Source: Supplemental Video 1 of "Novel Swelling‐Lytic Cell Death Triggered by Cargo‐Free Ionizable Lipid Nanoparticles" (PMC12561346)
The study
The authors make empty lipid nanoparticles, called ipLNP, from the ionizable phospholipid IP9, the helper lipid DDAB, cholesterol and DMG-PEG2000. They add them to several cultured cell lines and study how the particles themselves affect cells.

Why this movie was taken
It is part of a time-lapse comparison of three cell lines. This one shows B16F10 mouse melanoma cells, identified from the video number and the text; no cell name is printed in the frames. ipLNP (IP9 at 5 µg/mL) and SYTOX Green were added together, and the cells were kept at 37 °C and 5% CO2 in a high-content plate imager. Grey is bright field. Green is SYTOX Green, a DNA dye that cannot cross an intact plasma membrane, so it reports loss of membrane integrity. Single panel, one image every 10 min; the printed clock runs from 0 h 0 min to 16 h 30 min. No scale bar is visible.

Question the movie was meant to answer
Does the appearance of the cells change after ipLNP is added, how and how fast, and when, if at all, does the dye enter them?

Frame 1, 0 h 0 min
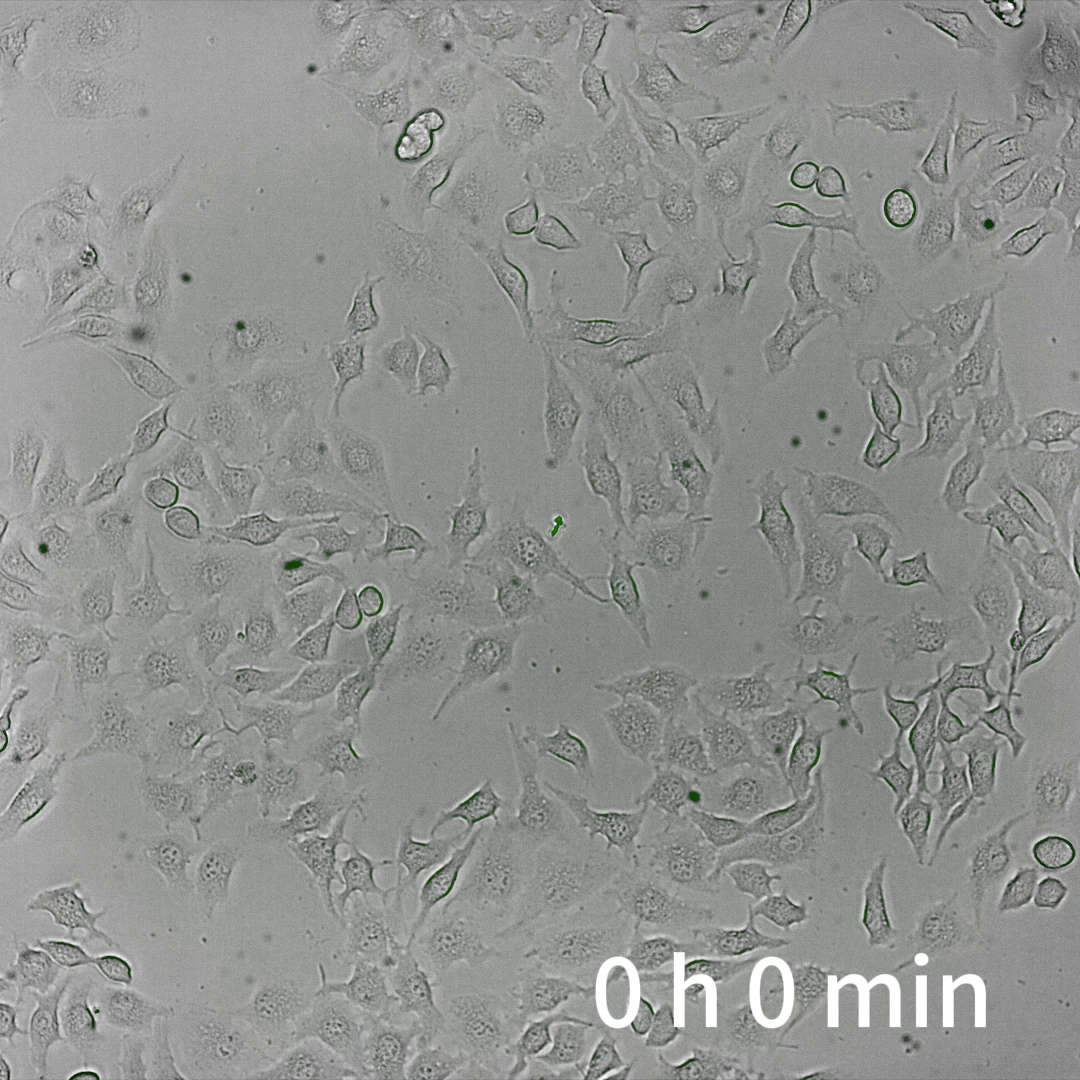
These mouse melanoma cells grow as a loose adherent layer, each held flat by integrin adhesions and an actin cytoskeleton under tension, with an intact plasma membrane that keeps ions, water and large charged molecules in balance. The empty particles test whether the lipids alone upset that balance. Permanently cationic DDAB probably helps the particles stick to the negatively charged cell surface. Ionizable phospholipids of this kind are known from other work to be protonated in the acidic endosome and to disrupt its membrane there (PMC8149719). Damage could therefore begin at the surface or from within after uptake, and SYTOX Green would report only the step at which the plasma membrane lets the dye reach DNA.

At time zero the population looks healthy. Most cells are spread into spindle or polygonal shapes with thin protrusions, and nuclei with nucleoli are visible in many of them. The culture is probably proliferating: several smooth, rounded cells sit in pairs, as expected of daughters just after division, single round ones may be in mitosis, and one constricted, blistered clump near the upper edge could be a cell blebbing as it divides or a dying cell. No nucleus clearly holds SYTOX Green; most of the small dark, tinted specks are probably marks in the light path, not dead cells. This is the baseline for later rounding, swelling or dye entry.

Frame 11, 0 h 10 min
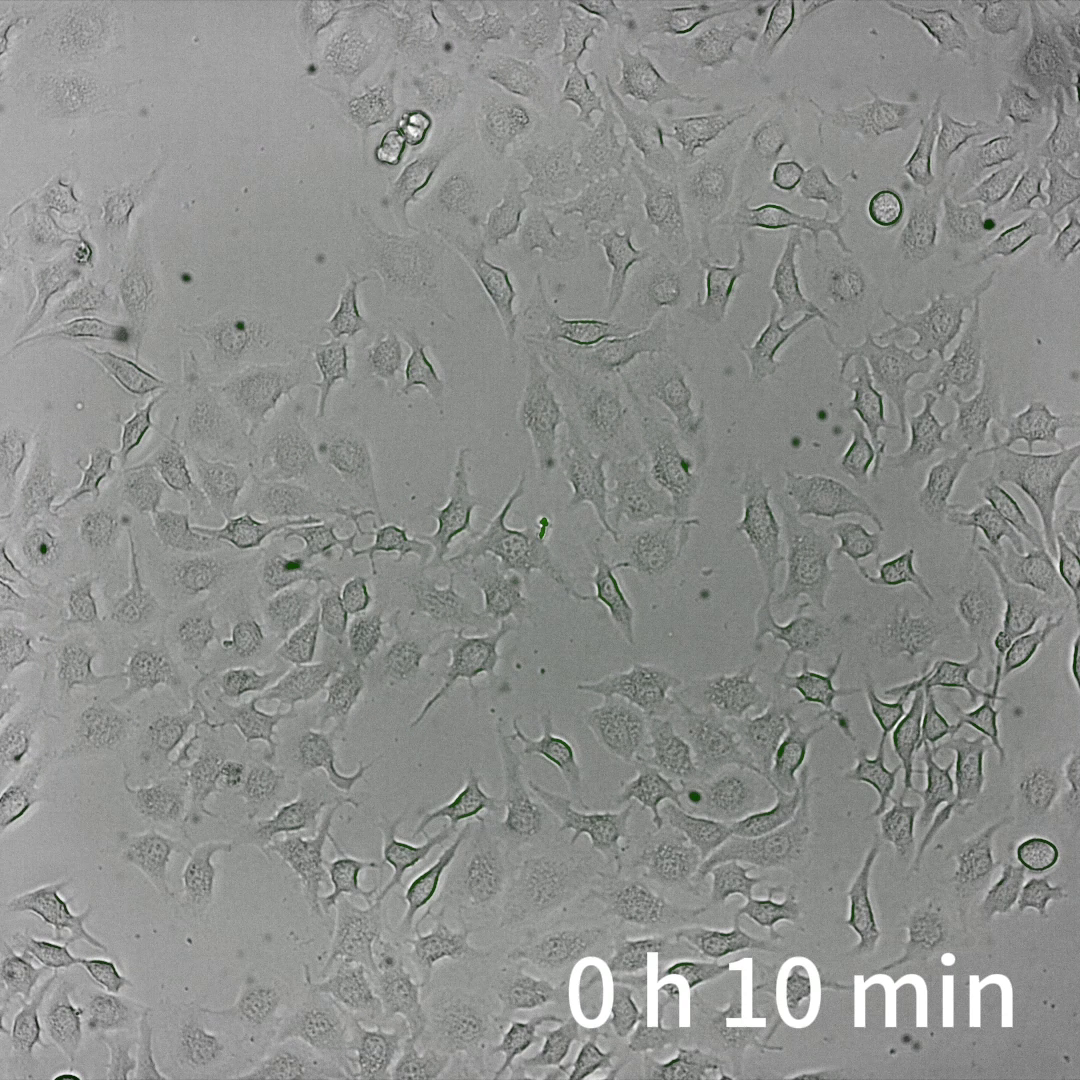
Within ten minutes some of the melanoma cells draw in their margins but stay attached and keep their membrane barrier. Several broad cells now have concave edges between anchored, pointed protrusions, and their nuclei are harder to make out against grainier cytoplasm. The layer as a whole still covers about the same area, so this is local reshaping. It suggests that lamellae retract while some adhesions hold, probably through actomyosin contraction or weakened edge protrusion. Particles contacting the surface could trigger it, but cooling, mixing or fresh medium could too, and a slight focus change may exaggerate the graininess.

Normal behaviour continues alongside: several of the rounded pairs flatten and become angular, which supports their being daughters respreading after division, while some single round cells stay round. The blistered clump separates into two distinct lobes, which favours a cell blebbing through cytokinesis over a dying one. No cell nucleus newly takes up SYTOX Green, so early shape change precedes any detectable dye entry.

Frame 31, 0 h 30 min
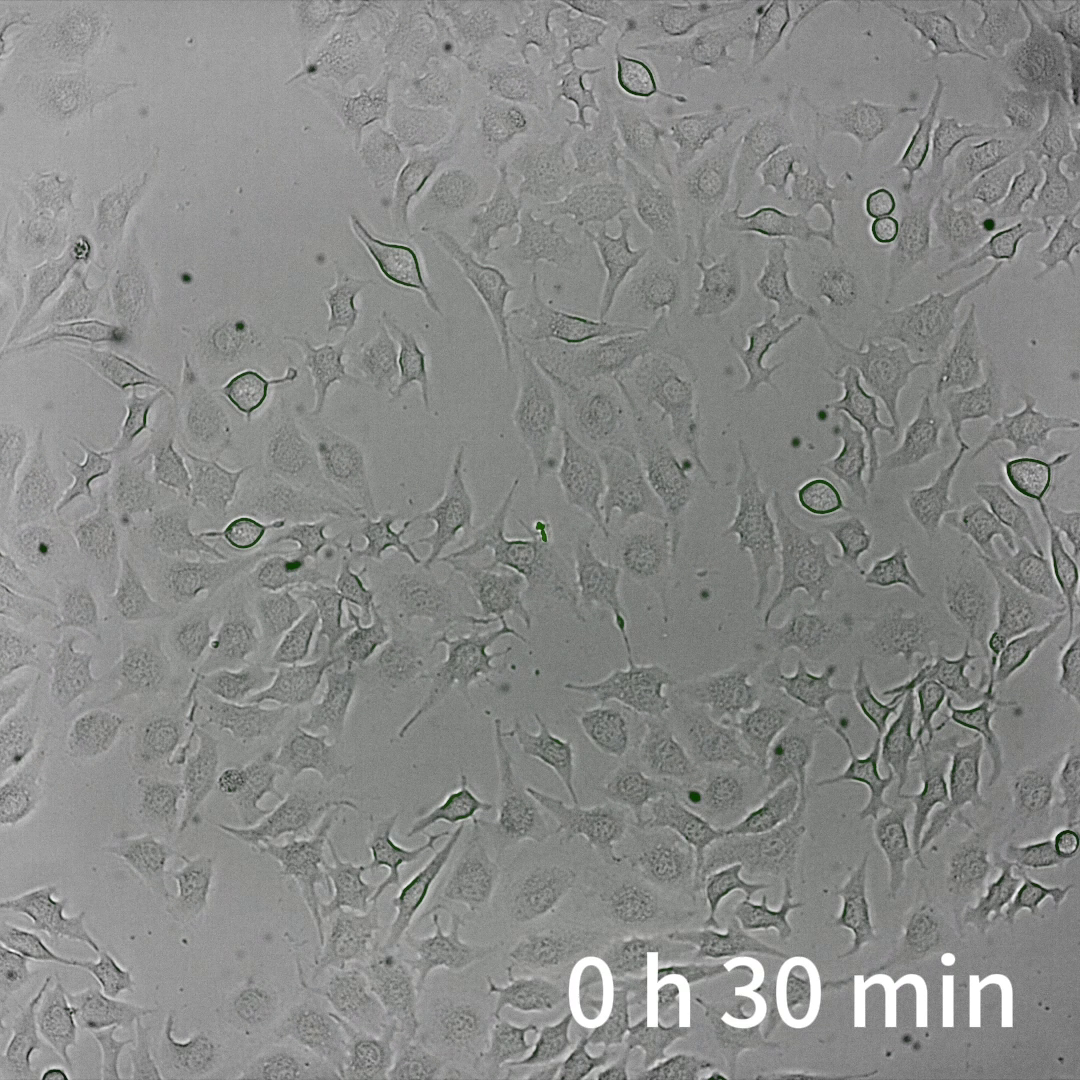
The melanoma cells are still dividing half an hour after exposure, so the machinery for mitosis and cytokinesis works in at least these cells. A single round cell near the upper right cleaves by 20 min and is two smooth daughters by 30 min. Another near the right edge divides into a blistered pair, and one daughter then flattens. The two blistered lobes near the upper edge also smooth and flatten into two cells by 20 min, so they were almost certainly daughters, blebbing as cells often do during cytokinesis.

About six scattered cells round up into smooth, refractile bodies, some with thin tails still attached. This is probably mitotic rounding, in which adhesions are released and cortical actomyosin and osmotic pressure lift the cell body; an early toxic response in a sensitive minority remains possible until they divide or fail to. Most others stay spread, so the earlier retraction has not become collective rounding. No nucleus newly takes up SYTOX Green; the signal along refractile margins is probably an optical edge effect.

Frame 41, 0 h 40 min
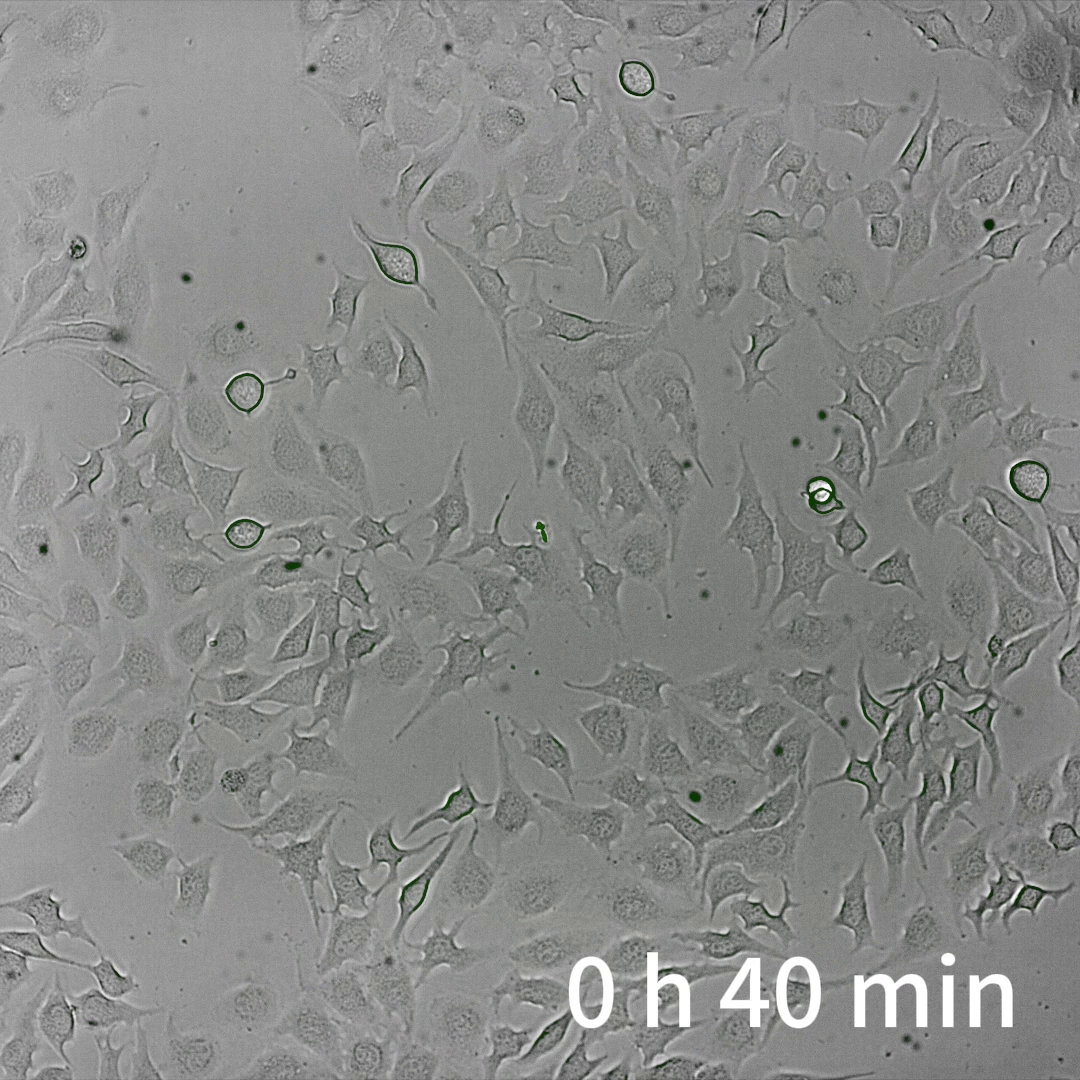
The melanoma cells still complete the return from division to adhesion, which argues against a general early collapse of their cytoskeleton. The two smooth daughters seen at 30 min are now flat and angular, and the rounded daughter near the right edge also becomes polygonal. Such respreading needs working integrin adhesions and new actin-driven protrusions.

One of the round cells near the centre right, with no tail, becomes a compact body with two overlapping bright outlines. It is probably cleaving with one daughter above the other, which would support mitotic rounding, though blebbing or detachment remains possible. Two others, near the top and the right edge, round up further as their tapered ends shorten, while the remainder change little and are unresolved.

Among the spread cells, some stay concave, but a crescent-shaped one refills its margin with a thin lamella, so retraction is at least partly reversible. No nucleus newly takes up SYTOX Green, so there is still no sign of plasma membrane failure.

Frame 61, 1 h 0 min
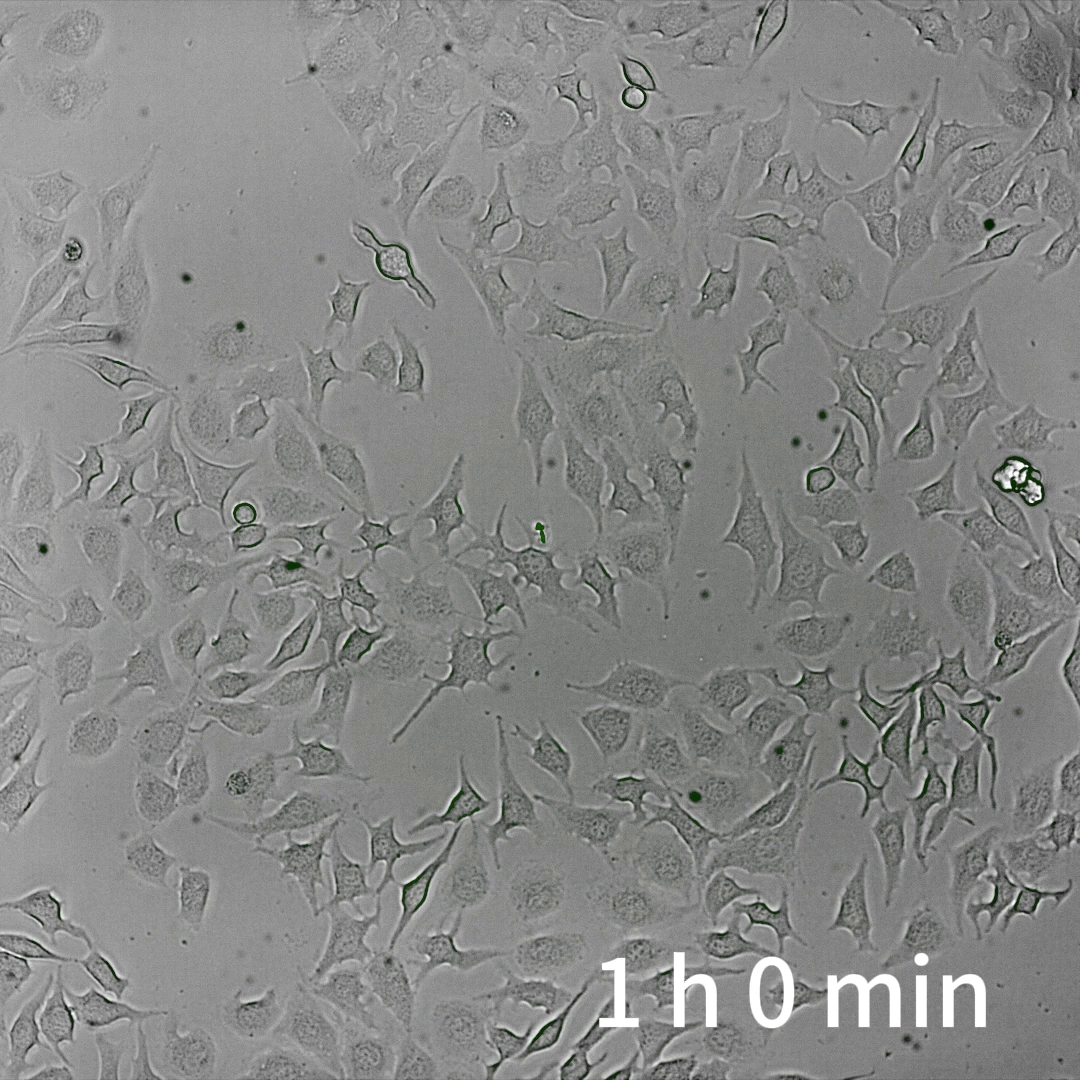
Most of the cells that rounded up by 30 min prove to have been in mitosis, so an early toxic response no longer explains them. The tailed cell on the left and the round one below it have each cleaved by 50 min. The one near the top has cleaved by 1 h, and the overlapping body near the centre right resolves into two daughters. Several of these daughters already flatten, so spindle, contractile ring and readhesion still work in these cells. The right-edge cell abruptly becomes a refractile, blistered cluster, probably blebbing during cytokinesis, although early death is possible until it respreads. The two-tailed cell rounds its centre but keeps both thick processes and remains undivided.

Among the spread cells, retraction slowly advances. In the lower right, several go from broad to star-shaped and gaps open between neighbours, suggesting that lamellae are lost while tip adhesions hold. Particles may contribute, but ordinary motility could too. No nucleus newly takes up SYTOX Green, so plasma membranes still exclude the dye.

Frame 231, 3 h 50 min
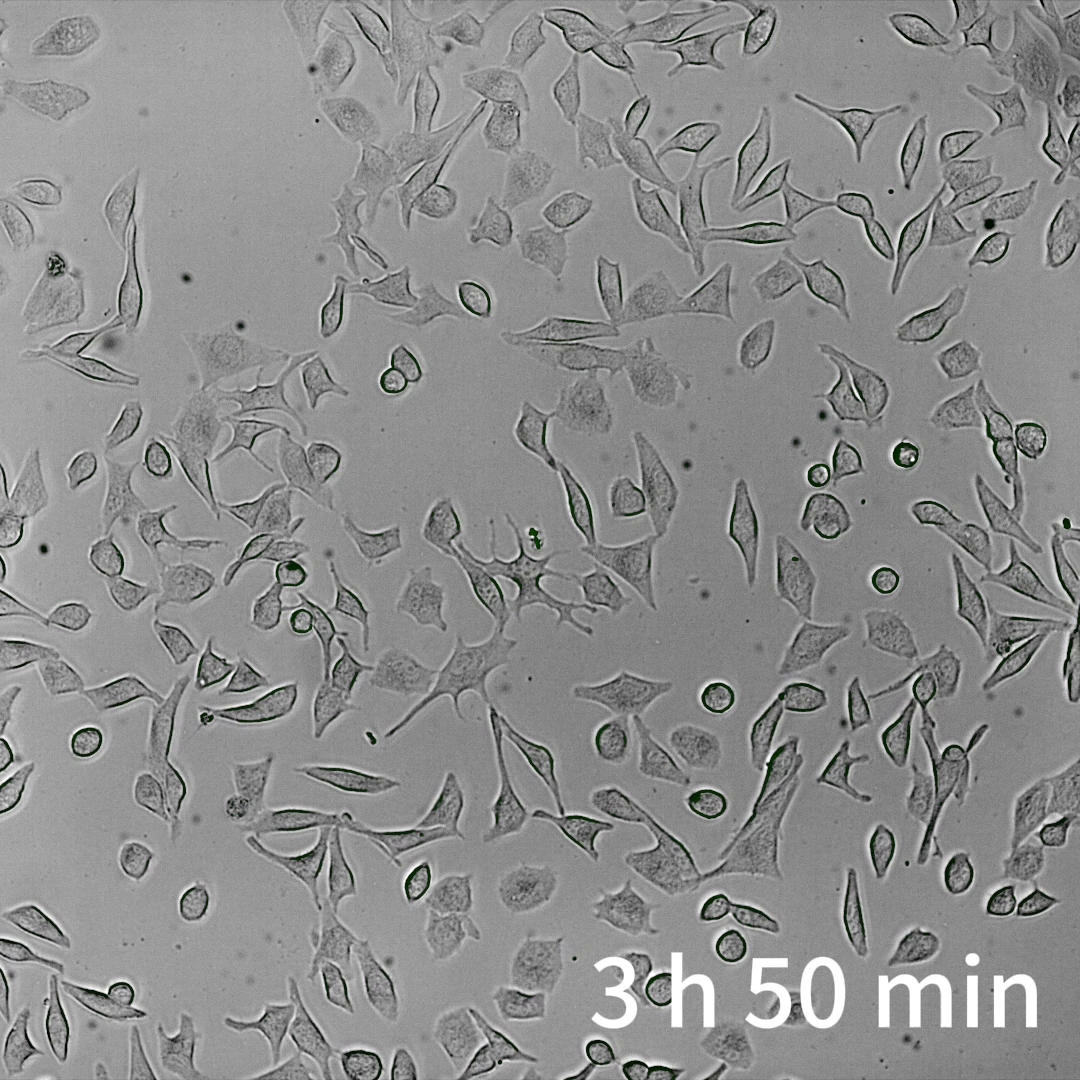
Across the population, the melanoma cells have lost much of their spread area, so retraction is now collective. Many of the broad and star-shaped cells have become smooth spindles or ovals with wide gaps between them. The tip adhesions that held at 1 h have probably released in many cells, letting cortical tension pull the bodies in and thicken them. Most of this was complete by about 3 h. A change lasting hours makes a brief handling effect less likely, and the delay would suit particle uptake followed by intracellular stress, but neither is shown here.

Division becomes rare or abnormal. The blistered right-edge cell resolves into two daughters by 1 h 10 min, so it was dividing. The two-tailed cell blisters at the same time, but its ends spread as separate flat pieces and its body flattens beside small round fragments, probably a faulty division. I see no clear division after that. Instead some cells round and recover: one on the lower left is a ball from 1 h 50 min to 2 h 20 min and then respreads, and another left of centre blisters at 2 h 30 min and is flat again by 3 h 40 min. Two cells right of centre round at about 1 h 40 min and 3 h and stay round without dividing, which suggests mitotic arrest or early injury. I see no clear new nuclear SYTOX Green, so shape changes well before any detectable membrane failure.

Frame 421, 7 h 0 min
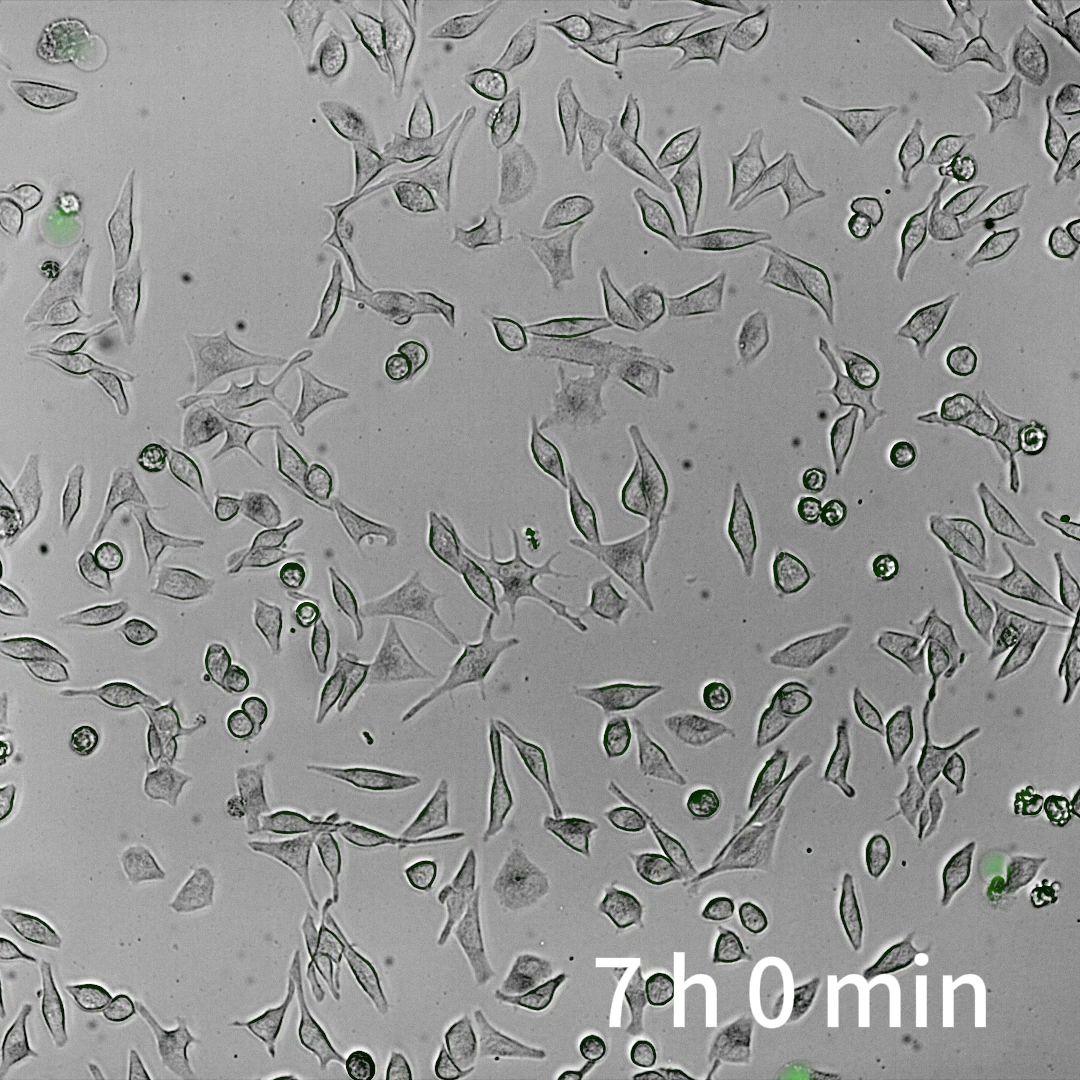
Plasma membranes are now beginning to fail in a small minority, late and usually after visible injury. Near the lower right edge, a cell already blistered at 6 h turns ragged by 6 h 30 min, SYTOX Green appears there at 6 h 40 min, and a dye-filled balloon grows from the same body by 7 h. An upper-left cell balloons at 6 h 50 min without obvious blisters first, then carries faint dye beside a clear bubble at 7 h. Blistering and ballooning can therefore be successive steps in one cell: contractile blebbing, then osmotic swelling as the membrane leaks. No death marker says which programme drives them. The earliest dye is in a body that appears on the left at 6 h 20 min; it probably drifted in while dying, because its dye-filled balloon takes shape over the next ten minutes.

Other cells blister while still excluding dye, including a cluster at the right edge. A few bodies stay round for hours, turn granular and do not divide, including the cell that blistered at 3 h, so injury or mitotic arrest fits better than normal mitosis. Most cells remain attached and dye-negative, retracted into spindles.

